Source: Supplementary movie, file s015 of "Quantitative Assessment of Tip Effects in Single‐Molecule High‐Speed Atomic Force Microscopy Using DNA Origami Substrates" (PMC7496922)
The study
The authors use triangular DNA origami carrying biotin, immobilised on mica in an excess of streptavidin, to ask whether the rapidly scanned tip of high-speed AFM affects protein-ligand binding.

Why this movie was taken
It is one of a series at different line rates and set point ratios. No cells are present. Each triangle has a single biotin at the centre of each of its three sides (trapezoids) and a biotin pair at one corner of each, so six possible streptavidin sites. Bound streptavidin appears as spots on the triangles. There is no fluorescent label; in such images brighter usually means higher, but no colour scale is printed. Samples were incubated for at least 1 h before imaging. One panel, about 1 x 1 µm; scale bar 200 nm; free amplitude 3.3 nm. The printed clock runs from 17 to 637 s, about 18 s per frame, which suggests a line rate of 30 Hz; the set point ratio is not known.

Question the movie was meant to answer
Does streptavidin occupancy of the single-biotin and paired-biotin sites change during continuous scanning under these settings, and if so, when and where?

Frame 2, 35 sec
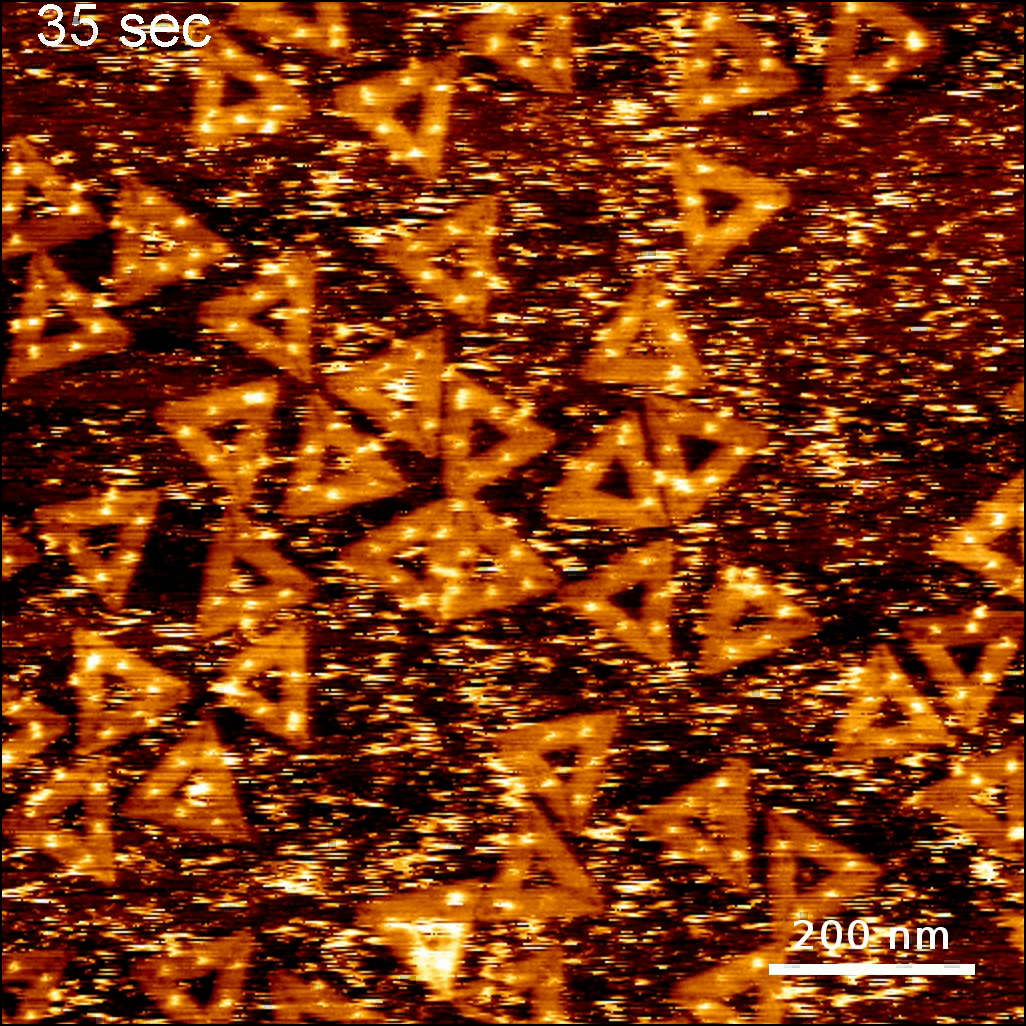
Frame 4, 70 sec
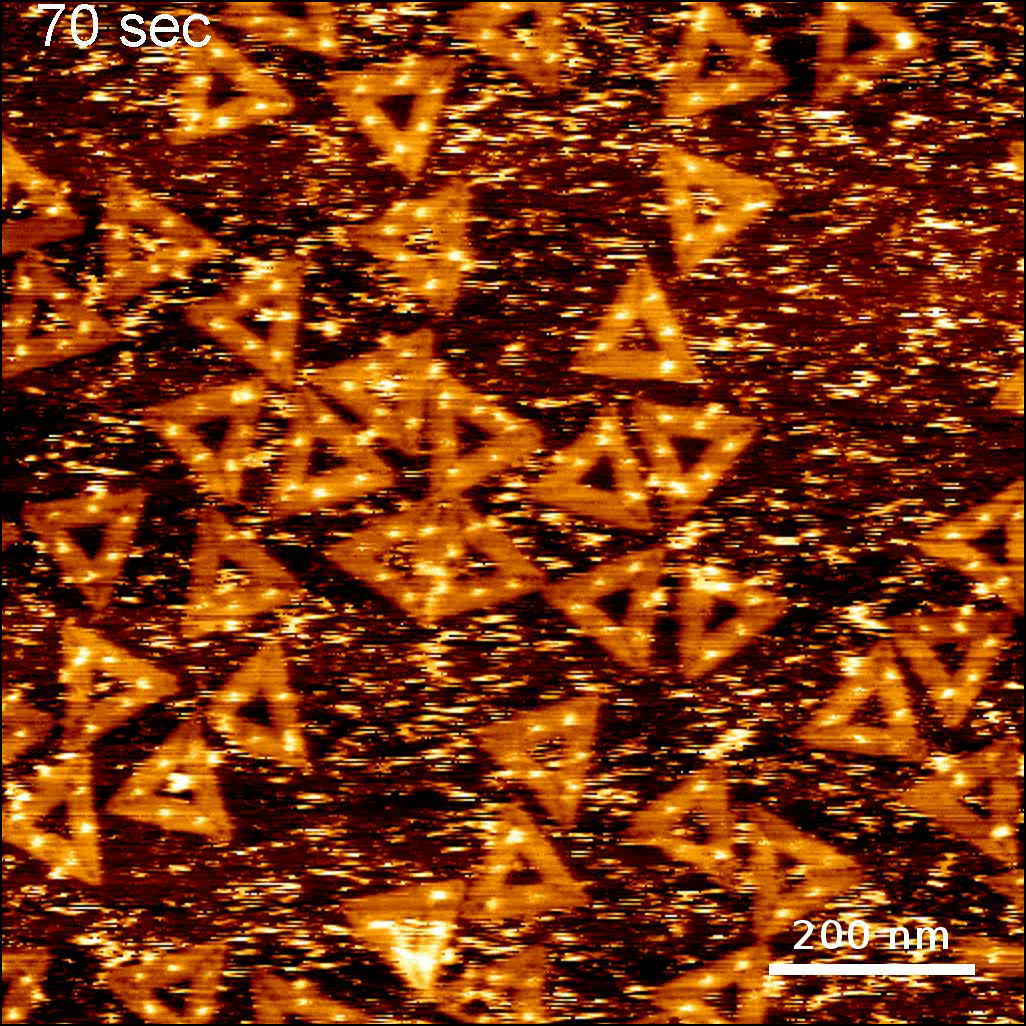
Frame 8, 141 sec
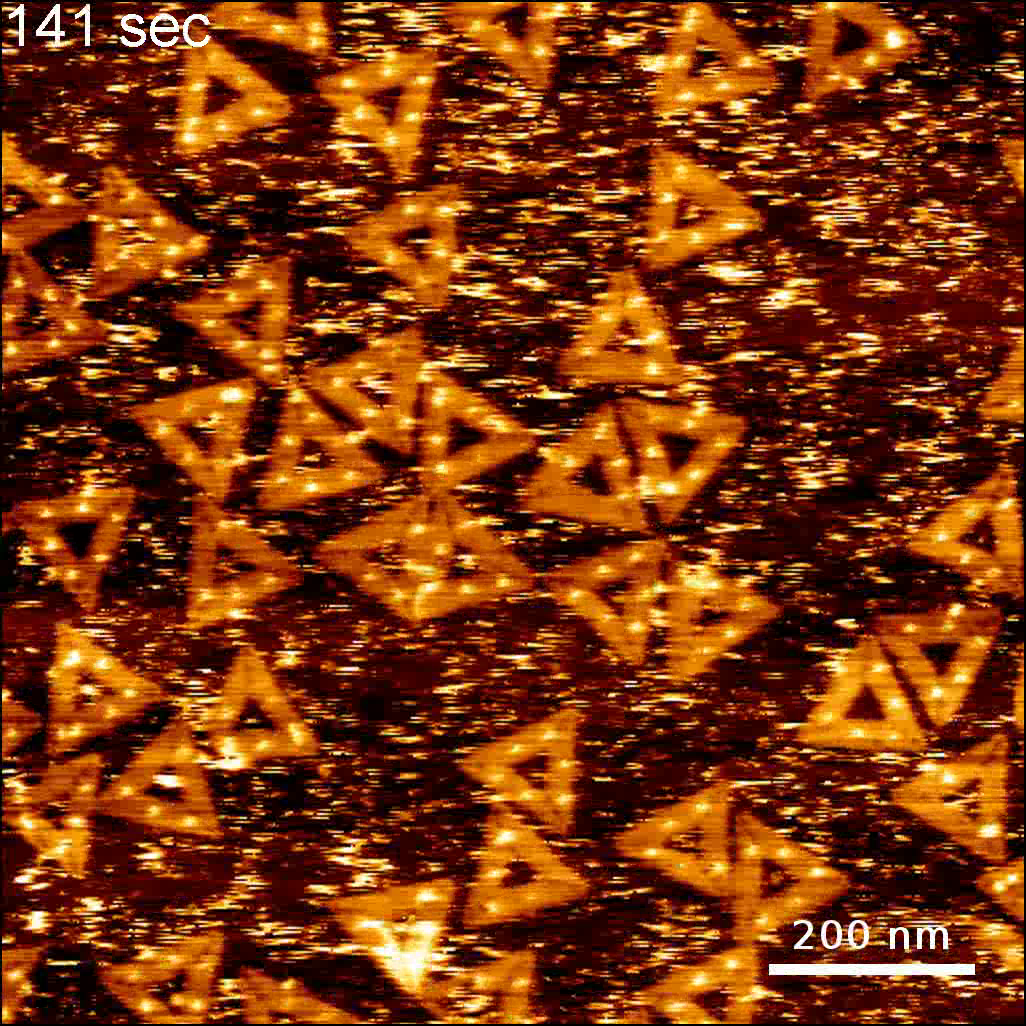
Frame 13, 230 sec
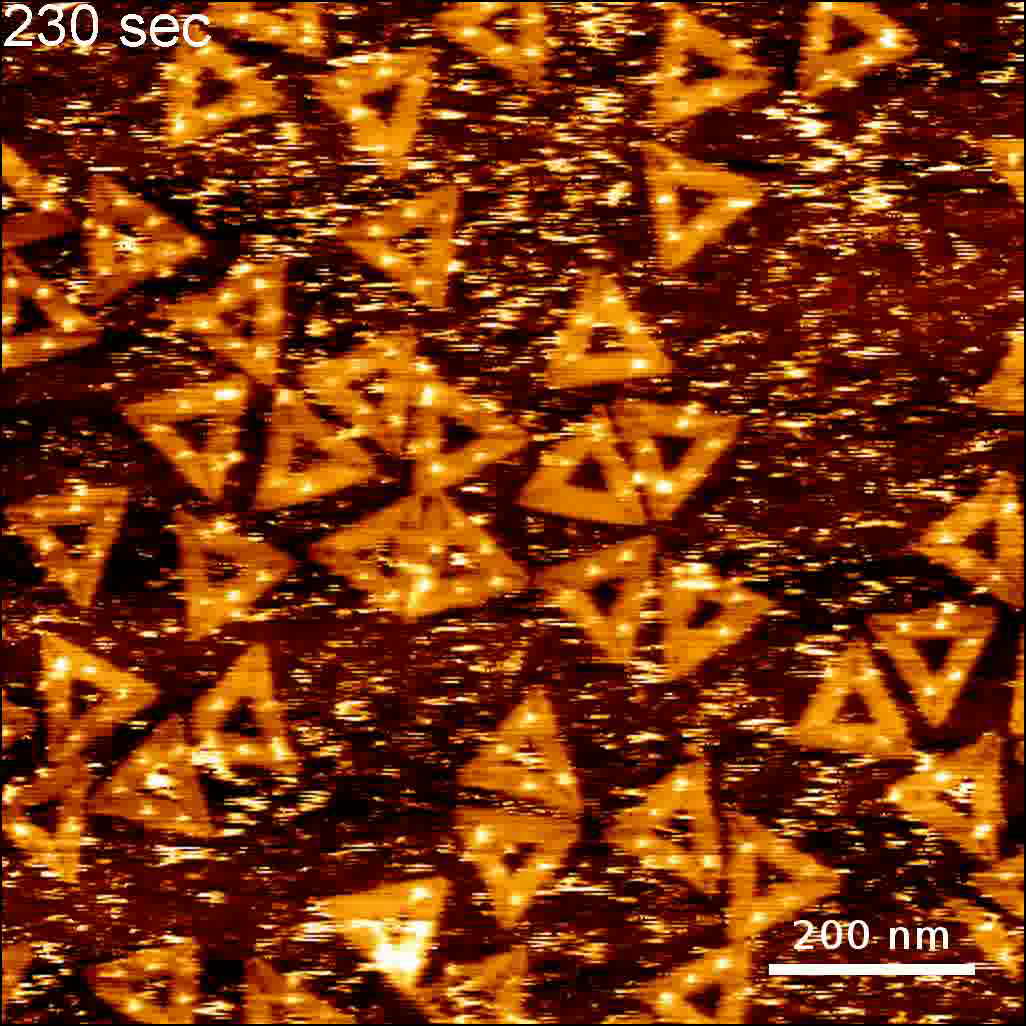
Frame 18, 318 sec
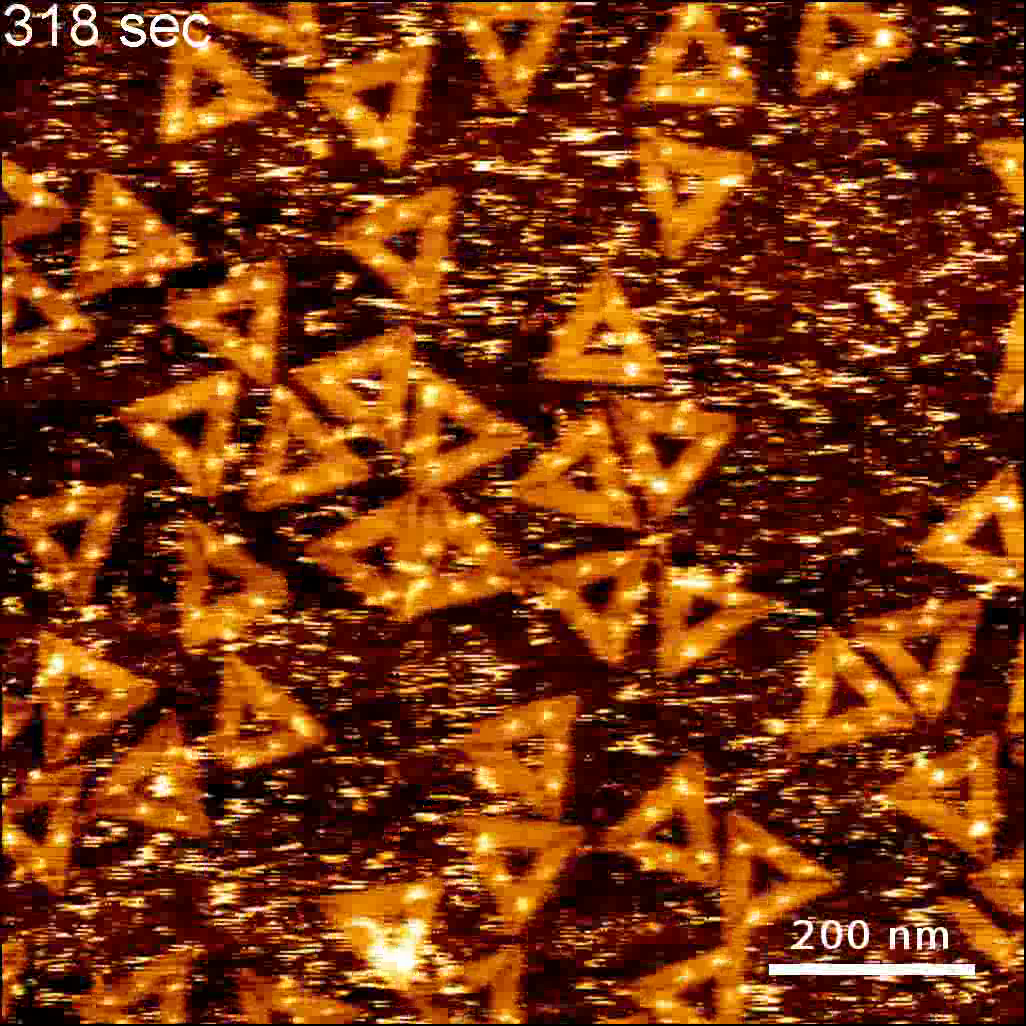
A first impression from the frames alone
Streptavidin losses fall in one burst after a quiet start, rather than spreading evenly or decaying from the first scan. By the notes' count, six of seven single-site losses occur between 159 and 283 s. None occurs in the first eight scans, none from 283 to 584 s, and one weak loss comes at 601 s. A constant chance per scan would spread them over the 36 scans. A weak subpopulation being used up should lose most at the start. A quiet start, a burst and then quiet instead suggests a temporary rise in tip force (feedback, set point or amplitude drift), perhaps followed by exhaustion of the vulnerable sites. The window was chosen after seeing the data and there are few events, so this is only a lead.

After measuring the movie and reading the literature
Streptavidin losses bunch within two minutes
While one field of DNA triangles was scanned for ten minutes, six of the seven streptavidin molecules that were lost for good from single biotin anchors left between about 160 and 280 seconds, but nothing in the images shows a change in tip force then and three sister movies show no such burst.

What could not be tested comes first: no force log and no repeat run at these settings were available, and the window was picked after seeing the data.

Each DNA triangle offers three single biotins and three biotin pairs to streptavidin. I followed the triangles through all 36 scans and read every designed site, with mirror-image positions as empty controls.

The bunching is there. Six of seven lasting losses from single biotins fall in frames 9-16, on five triangles. Counting temporary losses too, ten of thirteen do (84 sites, 68 filled at first), and eight of eleven in a separately seeded tracking. A sliding-window test gives p=0.012 for lasting losses and 0.001-0.010 for all; without the most mobile triangles it is 0.012. With window length free, p is 0.046. Losses spliced in artificially are found equally well, 91%, during and after the window, so the later quiet is real for lasting losses. In frames 2-8 only 79% are found, since some look empty from the start, and two-frame gaps are mostly missed throughout. The quiet start is therefore less secure: two uncalled candidates lie near frames 3 and 6, and the authors plot a first drop near 50 s.

A temporary rise in tip force is not shown. DNA looks a little brighter in frames 7-24, but the last eight of those scans had no losses; streaks and the contrast of stable streptavidin look alike in frames 9-16 and 17-24. These are poor force gauges, so the idea is unsupported and not refuted. Triangles turn more at losses than otherwise (P=0.007), driven by a few; this may be handling by the tip or disturbed reading. Compression refreshes at frame 13, where no loss falls.

None of three sister movies repeats it. At 40 Hz losses are spread (p=0.66). At 50 Hz they start at once. At SR 0.8 and 30 Hz the strict set has three losses and a relaxed set twelve, spread out (p=0.81).

The source paper identifies the condition as SR 0.7, 30 Hz, reports a small drop after a few minutes and a plateau, and fits exponentials without discussing bunching. A later study of the same system also fits exponential losses.

My judgement, an inference: rare, ordinary tip-induced unbinding with chance or motion-linked bunching is likeliest. A brief harsher spell remains possible.

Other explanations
1. Temporary rise in tip force (about 20%). The needed test, logged amplitude, set point and feedback error, cannot be run: no logs. FOR: losses bunch on scattered triangles and at both site types; DNA brightness is somewhat higher in frames 7-24 (312-339 against 287-315 before and 298-321 after); streptavidin contrast dips to 191 at frame 13. AGAINST: that hump outlasts the burst by eight scans with no further loss; bright-streak fraction (9.2-9.8%), streak length (about 12 px) and streptavidin contrast (191-214) in frames 9-16 overlap frames 17-24 (9.0-10.1%, 12-13 px, 200-217). No known force change was available as a positive control, so this null is weak.
2. Force rise followed by exhaustion of a weak subset (about 10%, untested). FOR: losses stop after frame 16. AGAINST: 62 of 84 sites remain filled, later losses at 28, 29 and 32, and no independent mark of a weak subset.
3. Movie compression or scoring artefact (about 10%). FOR: refreshed frames at 1, 13 and 25 and growing blockiness; early drift (17 px at frame 2) and noise; early detection 79% against 91%. AGAINST: losses at 9, 11, 12, 14, 15 and 16, none at 13; unwarped crops show them on 1, 7, 8 and 9.

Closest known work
PMC7496922 (source, opened): same movie and process, small drop then plateau; five chosen triangles and exponential fits, no test of clustering. PMC11475364 (passages opened): streptavidin on DNA origami at 20 frames per second, exponential loss curves used for tip-induced rates, site fluctuations; differs in scan rate, and no burst in the passages read. Left as new: only the uneven timing, in one movie. PMC12257290 and PMC3869265 were seen as abstracts only.

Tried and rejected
First tracker failed as DNA brightness changed, replaced; triangles 25, 29, 30 and 33 reseeded. Codec refresh as cause of the timing: rejected, no losses at refreshed frame 13. Rotating triangles as sole cause: rejected, though turning is raised at losses. Force change in brightness, streaks or contrast: nothing separates frames 9-16 from 17-24. Equal sensitivity over the movie: holds from frame 9, fails in the earliest scans.

